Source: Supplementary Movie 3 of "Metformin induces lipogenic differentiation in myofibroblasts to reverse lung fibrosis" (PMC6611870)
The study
The authors test what the antidiabetic drug metformin does to lung fibroblasts from patients with idiopathic pulmonary fibrosis (IPF), a disease in which scar tissue replaces the air sacs of the lung. They use cultured patient cells, lung slices and a mouse model.

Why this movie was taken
It is one of three time-lapse films of primary human IPF lung fibroblasts, given vehicle, the growth factor TGFβ1, or metformin. This is the metformin film; the dose is not stated for the movie, but most of the study's culture experiments used 5 mM. Treatment was added to live cells and LipidTOX, a red dye for neutral lipid, was added immediately afterwards. Single panel: grey is the brightfield image, red is LipidTOX fluorescence. Cells were kept at 37 °C and 5% CO2. One image per hour; the text gives 68 h in total, and the printed clock (days:hours:minutes:seconds) runs from 0 to 2 days 17 h (65 h) in the usable frames. Scale bar 100 µm.

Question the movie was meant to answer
Do the cells' shape and their LipidTOX signal change over time under metformin, and if so how and when?

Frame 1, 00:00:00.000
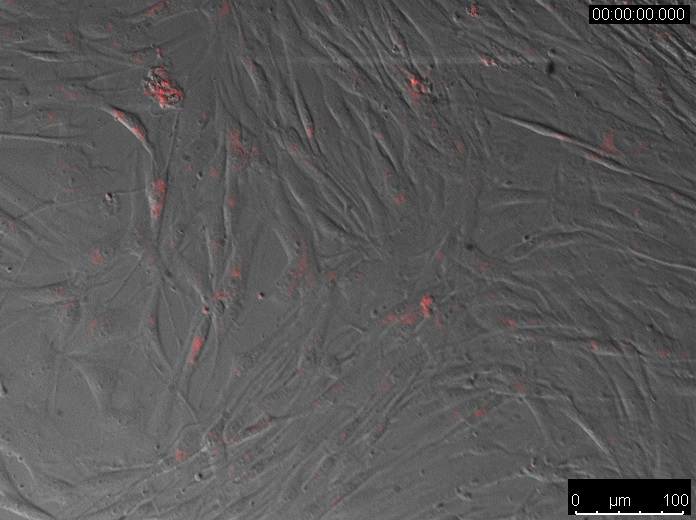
These fibroblasts come from scarred IPF lung, where such cells, especially once activated into myofibroblasts, build contractile actin bundles and deposit the collagen that stiffens the air-sac walls. TGFβ1 drives that state. Other work describes a related, opposite state, the lipofibroblast, which stores triglyceride in droplets under the transcription factor PPARγ. Metformin partly inhibits mitochondrial respiration and so activates the energy sensor AMPK, which can oppose TGFβ1 signalling. AMPK also acutely restrains fatty acid synthesis, so lipid gain is not its obvious outcome; the film asks whether shape and neutral lipid change anyway.

At the start the cells are well spread and nearly confluent, long and spindle-shaped, aligned side by side in curving streams with some sparser ground between them. This order is typical of fibroblasts that have crowded and aligned with their neighbours; it does not by itself prove a myofibroblast state. LipidTOX is weak and patchy: many cells have a small cloud, often beside the nucleus, and a few slender cells hold more, so some lipid probably predates the drug. The brightest patch is a rough, compact clump, probably a dying cell or debris that binds dye. Because dye has only just been added, early brightening could partly reflect uptake.

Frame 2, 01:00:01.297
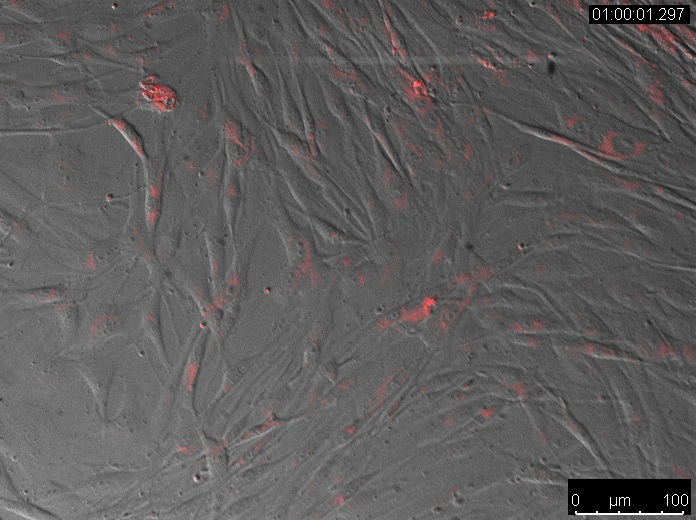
In the first hour the fibroblasts keep their long, spread shapes and their stream-like alignment, shifting only slightly, so metformin has not yet visibly changed their adhesion or cytoskeleton. LipidTOX more than doubles across the culture, mainly around nuclei: a flat cell beside a long spindle now shows a nearly complete ring around its dark nucleus, and a slender cell carries a separate patch at each end of its nucleus.

A rise this fast and widespread, in places that were already faintly stained, most simply reflects dye still entering cells and reaching existing lipid, perhaps with some weaker labelling of perinuclear membranes such as ER. The vehicle-treated cells of the same study also brighten, by about half, in their first hour. A new lipid-storing programme driven by PPARγ would need transcription and enzyme synthesis, and probably many hours. Rapid droplet filling from fatty acids in the medium cannot be excluded. The diffuse clouds do not resolve individual droplets. This frame is therefore probably the better baseline for judging later lipid gain.

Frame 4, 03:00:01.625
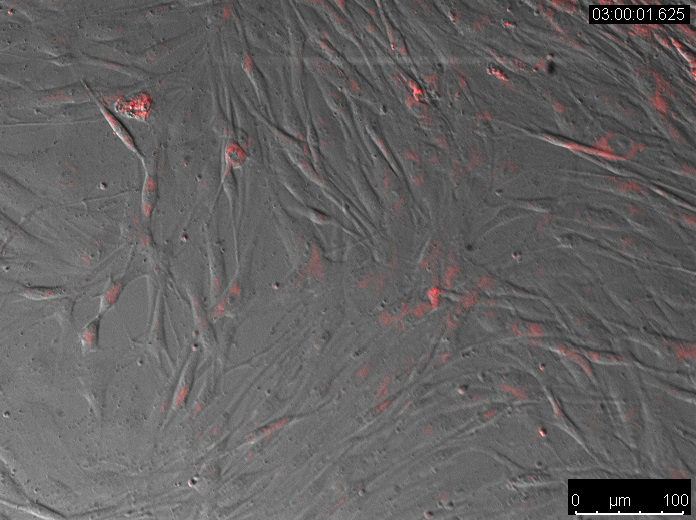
A few fibroblasts are probably entering or finishing mitosis, while the rest keep their spread, aligned form. In the sparse area, a flat cell with a faint perinuclear ring first drew in to a compact, thickened body. Two similar small cells joined by a thin bridge now occupy its place, each with a share of the LipidTOX, as expected of daughters respreading after division. The round stage was not caught, so retraction beside a migrating neighbour remains possible. Further up, another flat cell has abruptly rounded, its LipidTOX packed around a dark centre, which fits mitotic rounding or, less likely, early detachment. Its brightening probably reflects the same lipid folded into a thicker cell, not new lipid.

Cells dividing now would have committed before or soon after metformin arrived, so they do not test its effect on proliferation. Elsewhere LipidTOX has levelled off, and the bright central patch has shrunk, supporting dye equilibration as the main cause of the first-hour rise. No lipid-storing response is visible yet.

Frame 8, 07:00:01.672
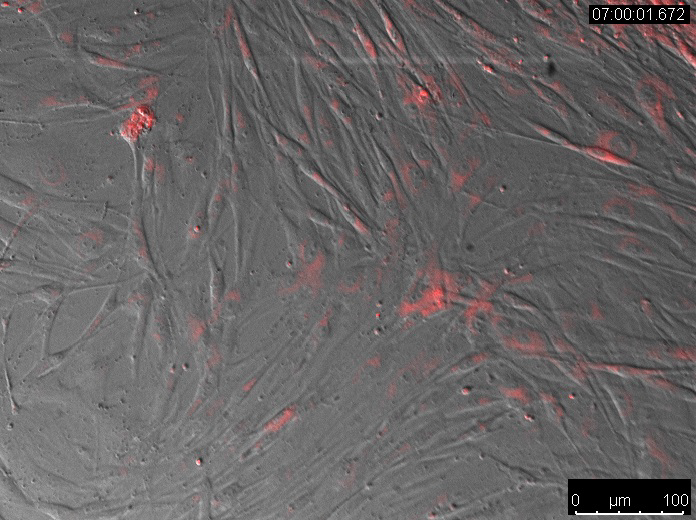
Fibroblasts are still dividing and respreading normally under metformin. The cell that had rounded up at 3 h split into two small bodies, each keeping LipidTOX, which then flattened and lengthened over the next two to three hours; this rules out detachment. A second pair of round cells appeared briefly at the lower edge of the culture and had respread by 6 h. The slender cell with dye at both ends of its nucleus also balled up at 4 h, and two stained bodies lay along its line at 5 h, possibly another division. The cells in the sparse area interpreted earlier as daughters have drawn out into thin processes, so adhesion and actin-driven spreading still work.

Another slender, lipid-stained fibroblast pulled in toward the bright clump and merged with it, leaving a thin tail. It may be engulfing debris, or itself contracting and dying.

LipidTOX resumes its rise, gaining about three quarters between 3 and 7 h in nearly every part of the culture, and the central patch has regrown, so its earlier shrinkage was weak evidence for dye equilibration. Movement and overlap of cells cannot explain a rise this general. Lipid gain is possible, but slow dye uptake is not excluded; vehicle-treated cells reach their own plateau at 2 to 5 h.

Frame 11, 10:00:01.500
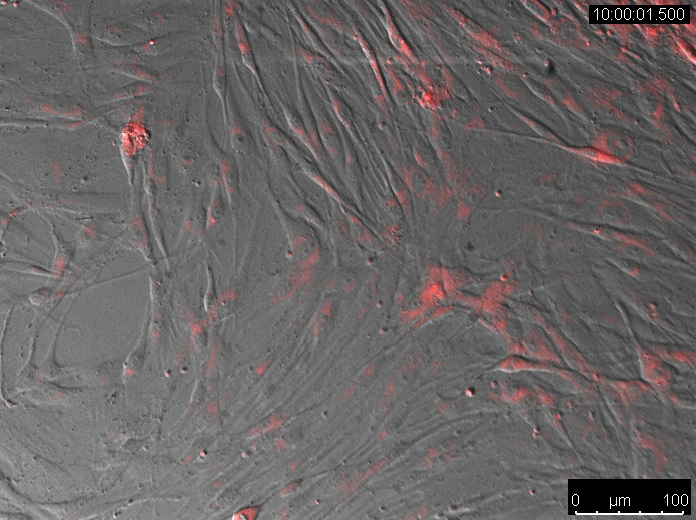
The fibroblasts are still motile, contractile and probably dividing under metformin, with no shared change of shape. In the sparse area a flat cell with a perinuclear LipidTOX ring drew in to a compact star at 9 h; by 10 h two lipid-stained bodies joined by a thin process lie there. The sequence matches the earlier division nearby, so a quick mitosis is the likely reading, although the split itself fell between images. A thick, bright cell now at the lower edge may be rounding for mitosis.

Below the central lipid-stained cells, ruffled, irregular margins pulled into a smooth, taut arc by 10 h, as expected when actomyosin tension draws on a cell edge held at a few adhesions. Nearby, a spindle cell's LipidTOX-marked body shifted along its stream at roughly 10 µm per hour and thickened. Another cell abruptly became narrow and branched, probably by retracting its lamella.

The clump has become rounder and more compact but keeps its tail, which fits either debris uptake or a dying cell.

LipidTOX rises by a further third across the culture, in flat as well as thick cells. Over the same hours the signal in vehicle-treated cells of the same study is falling, so ordinary dye kinetics alone fit this rise less well. Gradual lipid gain is plausible; slower dye uptake in this field could do the same.

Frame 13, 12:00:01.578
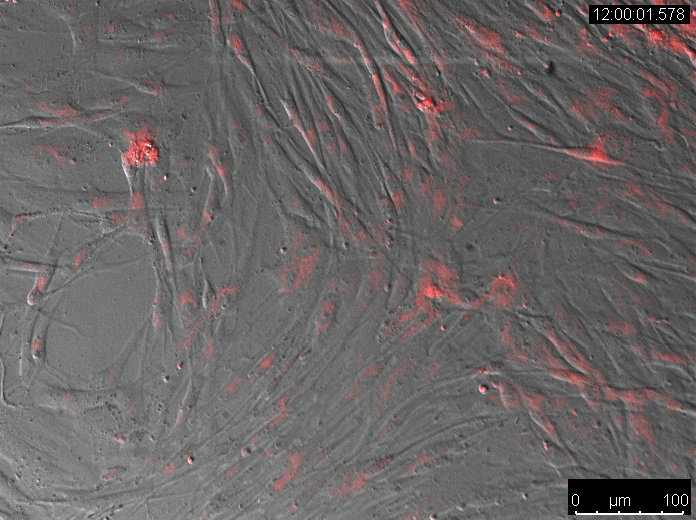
The fibroblasts keep remodelling cell by cell, with no culture-wide shape response to metformin. The taut arc beneath the central lipid-stained cells holds to 11 h and is gone by 12 h, leaving two LipidTOX-marked bodies joined only by thin, ragged processes. Adhesions probably let go, releasing actomyosin tension as the cells drew apart. Around the bare gap, slender cells close into a curved rim at 11 h, then lose its lower part an hour later.

The thick cell at the lower edge no longer appears there by 11 h. A lipid-stained body then lies further in along the stream, perhaps the same cell respread, so mitosis remains unproven. To its right, a small rounded body appears at 11 h and is gone by 12 h: division or a retracting cell end.

The clump loosens into a granular cluster surrounded by diffuse LipidTOX, which favours debris on or inside a living, flat cell over a cell steadily collapsing in death.

The culture-wide rise in LipidTOX is now levelling off, adding only about 6% in two hours. It stands near 2.5 times its 1 h level and is raised in almost every part of the field, still as diffuse perinuclear clouds and not resolved droplets. Dye and membrane labelling could contribute alongside stored lipid.

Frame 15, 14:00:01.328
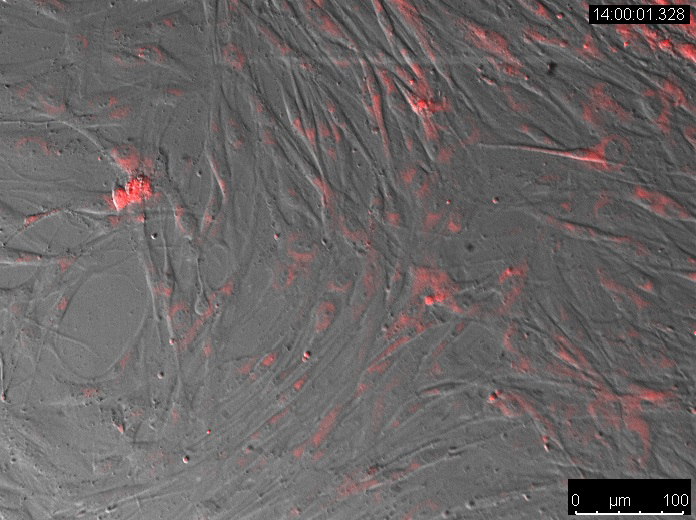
Fibroblast motility and spreading still dominate, with no common shape change under metformin. The bright clump travels toward the bare gap at about 20 µm per hour, a plausible fibroblast speed, so a crawling cell probably carries it. Diffuse LipidTOX that surrounded it at 12 h stays behind and separates, which weakens my reading that the clump lay in that flat cell. By 14 h the clump has two lobes, a granular mass and a smooth-edged body; the latter could be the carrier's contracted body, though a dying cell is not excluded.

Slender cells beside the gap disperse while thin margins close its lower side into a smooth oval, as tension along spread cell edges would produce.

Left of centre, a broad LipidTOX patch persists at 13 h, then resolves into two weaker perinuclear arcs. Neighbouring cells probably moved apart or flattened, so the apparent loss need not mean lipid breakdown. Patches elongate or broaden in some stream cells and in those toward the lower right, but local gains and losses cancel: summed over the culture, LipidTOX holds steady at the level reached by 12 h. The early rise has therefore reached a plateau.

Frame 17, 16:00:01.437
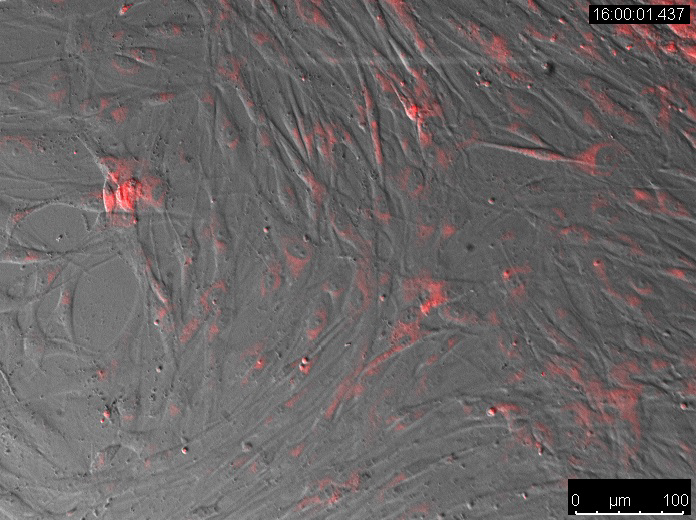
At least one fibroblast probably divides in this interval, about 15 hours after metformin was added. An elongated LipidTOX-stained cell in the lower right stream rounds up by 15 h, its dye ringing a dark centre, and by 16 h two lipid-stained bodies lie in its place. Rounding and respreading this fast fit mitosis better than death, though the split itself was not caught. If so, cell-cycle progression is not fully blocked; one division says nothing about rate.

Spread cells narrow the bare gap, its margins drawing inward from both sides, by lamellar advance or edge tension. The clump has nearly stopped, and diffuse LipidTOX now surrounds a nucleus beside it, probably a neighbour flattening or sliding against it.

Left of centre, the two weak arcs from 14 h become perinuclear LipidTOX in two separate flat cells, one with a bright cap beside its nucleus. The signal's recovery supports cell rearrangement over lipid breakdown. Over the whole culture LipidTOX stays on its plateau to 16 h, by which time vehicle-treated cells in the same study have lost about three quarters of their peak signal. Metformin may prolong lipid retention, but single fields that began at different brightness cannot show it.

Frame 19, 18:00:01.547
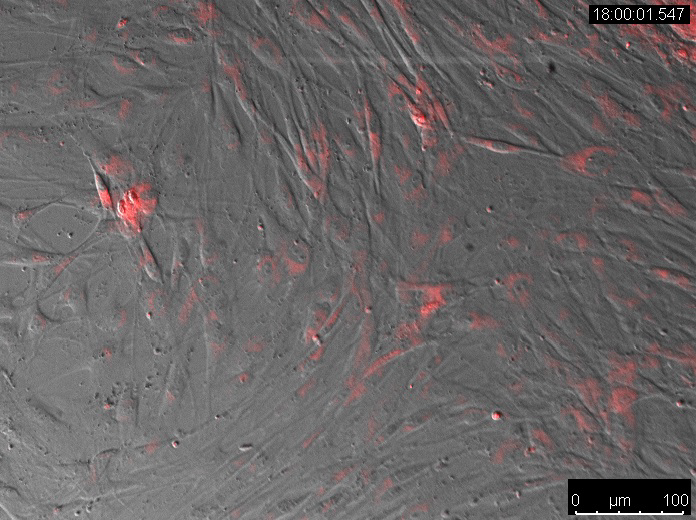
The fibroblasts are still spreading and changing partners about 18 hours into metformin. The larger bare oval beside the lipid-stained clump loses its outline by 17 h and is gone by 18 h. Broad, thin cells now cross that ground, one with a faint LipidTOX arc beside its nucleus, so lamellar spreading probably filled it. A smaller gap above keeps a smooth rim, as under-tension cell edges would.

The clump's smooth-edged lobe draws out by 18 h into a tapered, lipid-stained spindle, while the granular mass shifts away from it. That makes my dying-cell reading of this lobe unlikely, and it is probably not the carrier either; the flat cell alongside may be, though debris sliding on cells is also possible.

The two flat cells left of centre keep their perinuclear LipidTOX almost unchanged, while other patches lengthen, split or fade. Cell rearrangement explains individual changes, but the culture as a whole has left its plateau, losing about a tenth of its LipidTOX in two hours. Bleaching or dye leaving the cells is a likely cause, since vehicle-treated cells fade too; lipid use could add to it.

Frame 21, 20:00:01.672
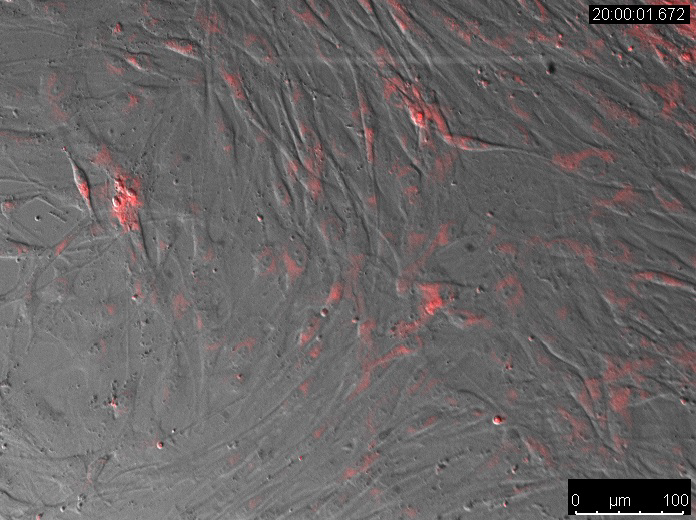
Individual fibroblasts are still crawling and trading neighbours at 20 h, with no shared shape response to metformin. The lipid-stained spindle that emerged from the clump draws away at roughly 10 µm per hour, its LipidTOX packed to one side of its nucleus. The granular mass stays behind, which supports the view that this spindle is a living cell and not the carrier. A second spindle below the clump pulls its body up toward it, and the mass lengthens into a ragged band over that end. This cell may be crawling beneath the debris, engulfing it or simply overlapping it. The small gap keeps its taut rim but shifts in the same direction as the departing spindle, as mechanically linked edges would.

In the upper stream, a long spindle slides about 15 µm per hour until it meets a bright lipid-stained group, while stacked, stained cells nearby spread apart. LipidTOX redistributes with these movements, and one of the two flat cells left of centre weakens slightly. Summed over the culture the signal drops by another tenth, so the slow general fade continues beneath the local changes.

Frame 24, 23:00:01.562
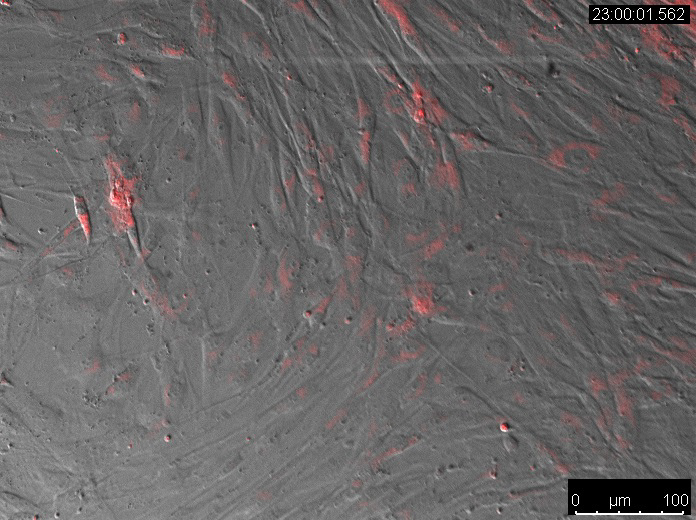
The fibroblasts keep turning, sliding and respreading one by one, with no shared shape response at 23 h. The lipid-stained spindle that was leaving the clump stalls for an hour, then turns sharply and runs about 27 µm in two hours along its own long axis, past the clump and no longer straight away from it. LipidTOX stays packed toward its leading end. It has probably shifted its polarity and pulled in its old process. The taut rim of the nearby gap disappears, so those edge adhesions probably released or cells crossed the ground.

In the upper stream, the spindle that had met the bright group flattens into a broad triangular body while keeping its long tail. A LipidTOX band draws out beside it by 21 h and settles as a separate patch just beyond the group by 22 h, probably a stained cell sliding out from among its neighbours.

Perinuclear LipidTOX sharpens into a horseshoe in one flat cell to the right, but the culture as a whole loses about a quarter of its signal in three hours, nearly everywhere at once. Brightfield detail barely changes, so focus drift explains little. Bleaching or dye loss is likely because vehicle-treated cells fade as well; lipid use is possible.

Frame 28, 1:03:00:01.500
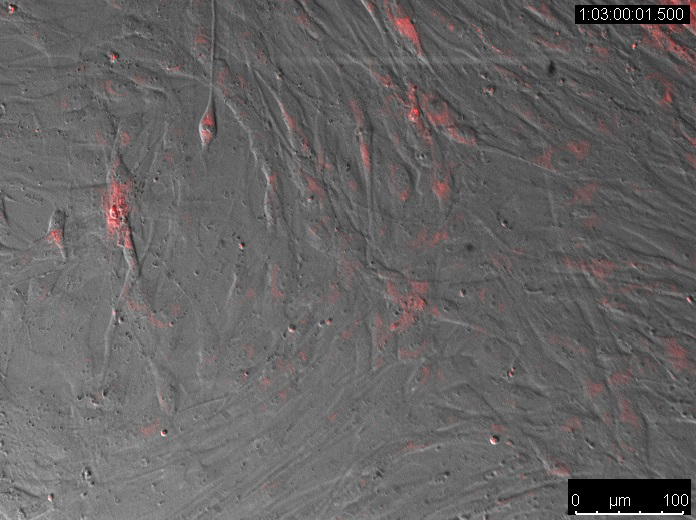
One fibroblast collapses a long process between 25 and 27 h, showing that metformin-treated cells can still contract locally and abruptly. Above and to the side of the clump, a faint, flat cell first narrows into a spindle, then pulls in its lower process at roughly 30 µm per hour, faster than most crawling seen here. It ends as a thick teardrop hanging from a long, thin tail. Loss of the far adhesions under actomyosin tension is likely; early mitotic rounding or switching direction could also begin this way. LipidTOX packs at both ends of its nucleus as the body thickens, so its brightening need not mean new lipid.

The spindle beside the clump moves on at about 8 µm per hour and shortens, lipid still at one end. The clump stays put, while the cell below it lengthens.

The horseshoe noted at 23 h breaks into two patches, so it was not a lasting gain. LipidTOX strengthens in an upper stream cell, but the culture-wide fade goes on, taking more than a quarter of the remaining signal in four hours and leaving less than half of the 12-16 h level. Vehicle-treated cells have faded further still, to below a tenth of their peak, so the loss is not evidence of a metformin effect on lipid.

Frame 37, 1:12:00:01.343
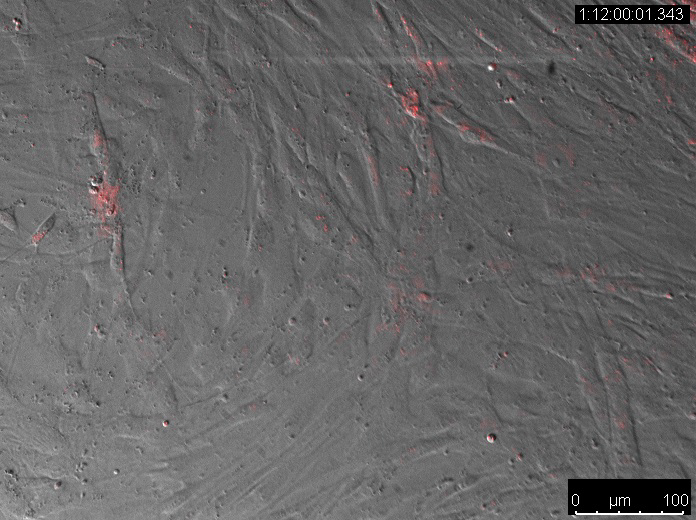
At least one fibroblast divides about 28 hours into metformin, yet over the following hours the culture falls unusually still. The teardrop cell of 27 h becomes two rounded, LipidTOX-bright bodies an hour later, one still held by the long upper tail, and by 30 h both are flattening. My favoured reading of its collapse, simple loss of adhesions, was therefore wrong: it was mitotic rounding. Both daughters inherit dye, and their signal fades as they spread.

From about 30 h crawling dies down while the cells remain spread: the spindle near the clump slows from 7-9 to 1-4 µm per hour, and by 35 h neighbouring cells change little from hour to hour. Vehicle-treated cells of the same study slow much less over this period. Failing lamellar protrusion, perhaps from limited ATP or altered Rac signalling, would fit.

The clump loosens by 30 h into diffuse, granular LipidTOX, with weakly stained refractile beads at its edge. A living, lipid-bearing cell under shed debris is likely. Cells above and below it stretch into one long line.

LipidTOX falls to about a fifth of its 12-16 h plateau, leaving small puncta in many cells, while the upper stream group stays brighter. Brightfield detail is steady, so focus drift is not the main cause. Vehicle-treated cells fade too, which favours bleaching or dye loss; AMPK-driven fatty acid oxidation is possible but not shown.

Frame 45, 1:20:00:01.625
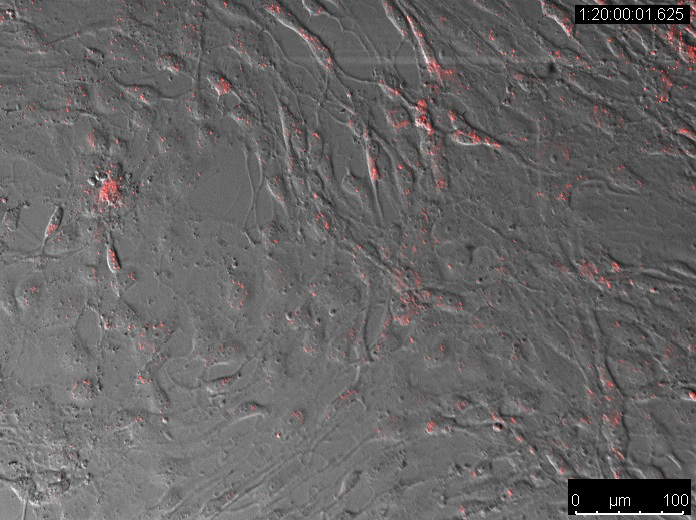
The fibroblasts now show their first shared change of shape, roughly 40 hours into metformin. From about 39-40 h, and most strongly by 43-44 h, broad lamellae withdraw, cell bodies thicken and thin branching processes remain. In the upper stream smooth-rimmed bare spaces open, and one ribbon-like cell narrows to fine strands. The line through the clump breaks as its lower cell shortens into a teardrop with LipidTOX inside. In the sparse corner below the clump, a thin sheet pulls back onto taut strands by 42-44 h and its surface turns granular, an early sign of local failure. Weakened adhesions, with remaining actomyosin tension pulling the cells in, would explain the contraction. Vehicle- and TGFβ1-treated cells of the same study stay spread at this time, which makes simple ageing of the culture less likely; AMPK signalling, energy stress or drug toxicity remain candidates.

LipidTOX stops falling at 38 h and then roughly doubles by 44 h, as discrete puncta that become about five times more numerous, including in flat cells that were almost unstained. In the vehicle film the signal never recovers. This fits neutral lipid collecting in droplets, by synthesis, uptake or reduced use, late enough for changed gene expression. Thickening and sharper detail probably add to it, and the total is still less than half of the earlier plateau. Whether these cells are becoming lipofibroblasts, the film alone cannot say.

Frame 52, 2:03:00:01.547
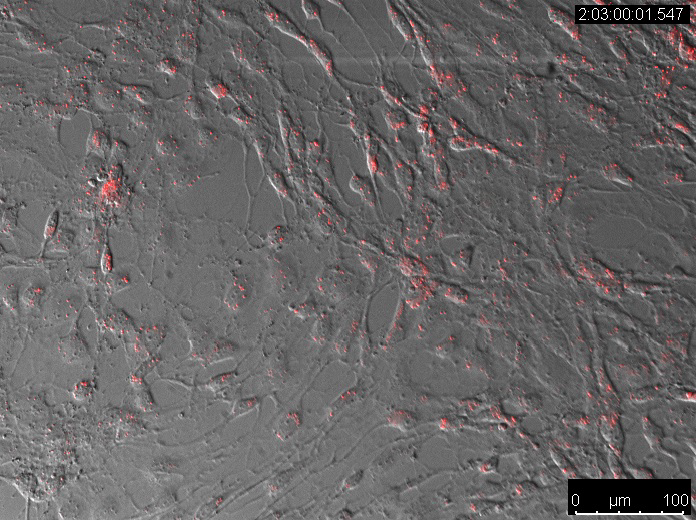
The fibroblasts have almost stopped crawling but keep drawing in their thin margins and gaining LipidTOX signal. Most cell bodies, including the teardrop below the clump, shift only a few micrometres in 7 h, against 10-20 µm per hour during the first day. Meanwhile bare ovals sharpen and widen beside the central lipid-rich group, another takes shape below it from about 49 h, and one opens above the clump by 51 h. Their smooth rims and long strands suggest that remaining adhesions still bear tension while lamellar protrusion fails, perhaps through low ATP or altered Rac and actin signalling. In the sparse corner below the clump the granular, blebbed area spreads over many tens of micrometres, so some cells there are probably degenerating. Elsewhere I see no clear division or mass detachment.

LipidTOX rises by about two fifths, and its puncta nearly double in number around nuclei and along the oval's edge, gradually and in many cells that stay put. Cell movement therefore explains less of the rise, strengthening the case for droplet accumulation, though thickening and focus still contribute. In other work, 96 h of 5 mM metformin gave IPF lung fibroblasts LipidTOX-positive droplets (PMC11209726), so a lipogenic programme fits; so does poor fatty acid oxidation under mitochondrial inhibition.

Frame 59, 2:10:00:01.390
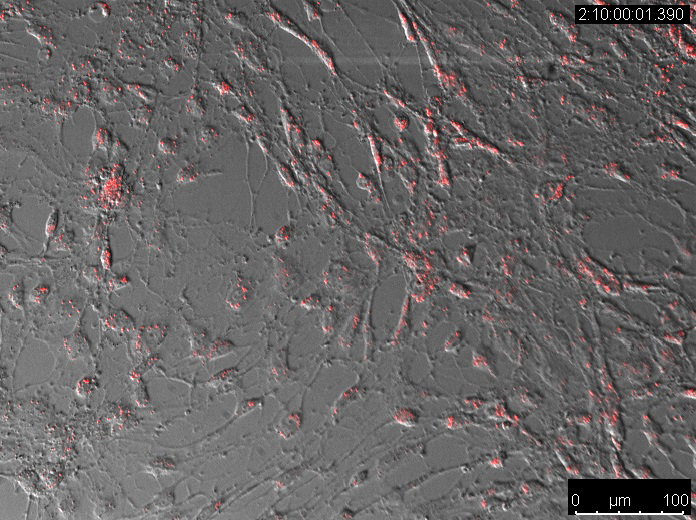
The fibroblasts are now almost fixed in place and still contracting, and some are probably failing. In the upper stream a lipid-stained cell thickens at 52 h, rounds by 53-54 h, then stays a small, compact ball to 58 h without visibly dividing or respreading. Earlier divisions finished in about one to three hours, so this is more probably early death or detachment, though mitotic arrest is possible. Strands and margins nearby grow beaded and granular, most abruptly at 57-58 h, and the sparse corner below the clump is now a broad mat of granules and lipid-stained beads. Membrane shedding or retraction fibres breaking up could produce this, as prolonged energy stress or nutrient exhaustion would. Most cells elsewhere remain attached, so death across the whole culture is still not shown.

Bare ovals persist with smooth rims, and the one to the right becomes better defined, so lost lamellae are not being rebuilt. LipidTOX puncta stay crowded around nuclei, and the total rises more slowly, by about a sixth in 7 h. With detail sharpening strongly at the same time, this supports retained lipid droplets more firmly than further synthesis; stressed cells can also store lipid, so a lipofibroblast identity remains unproven.

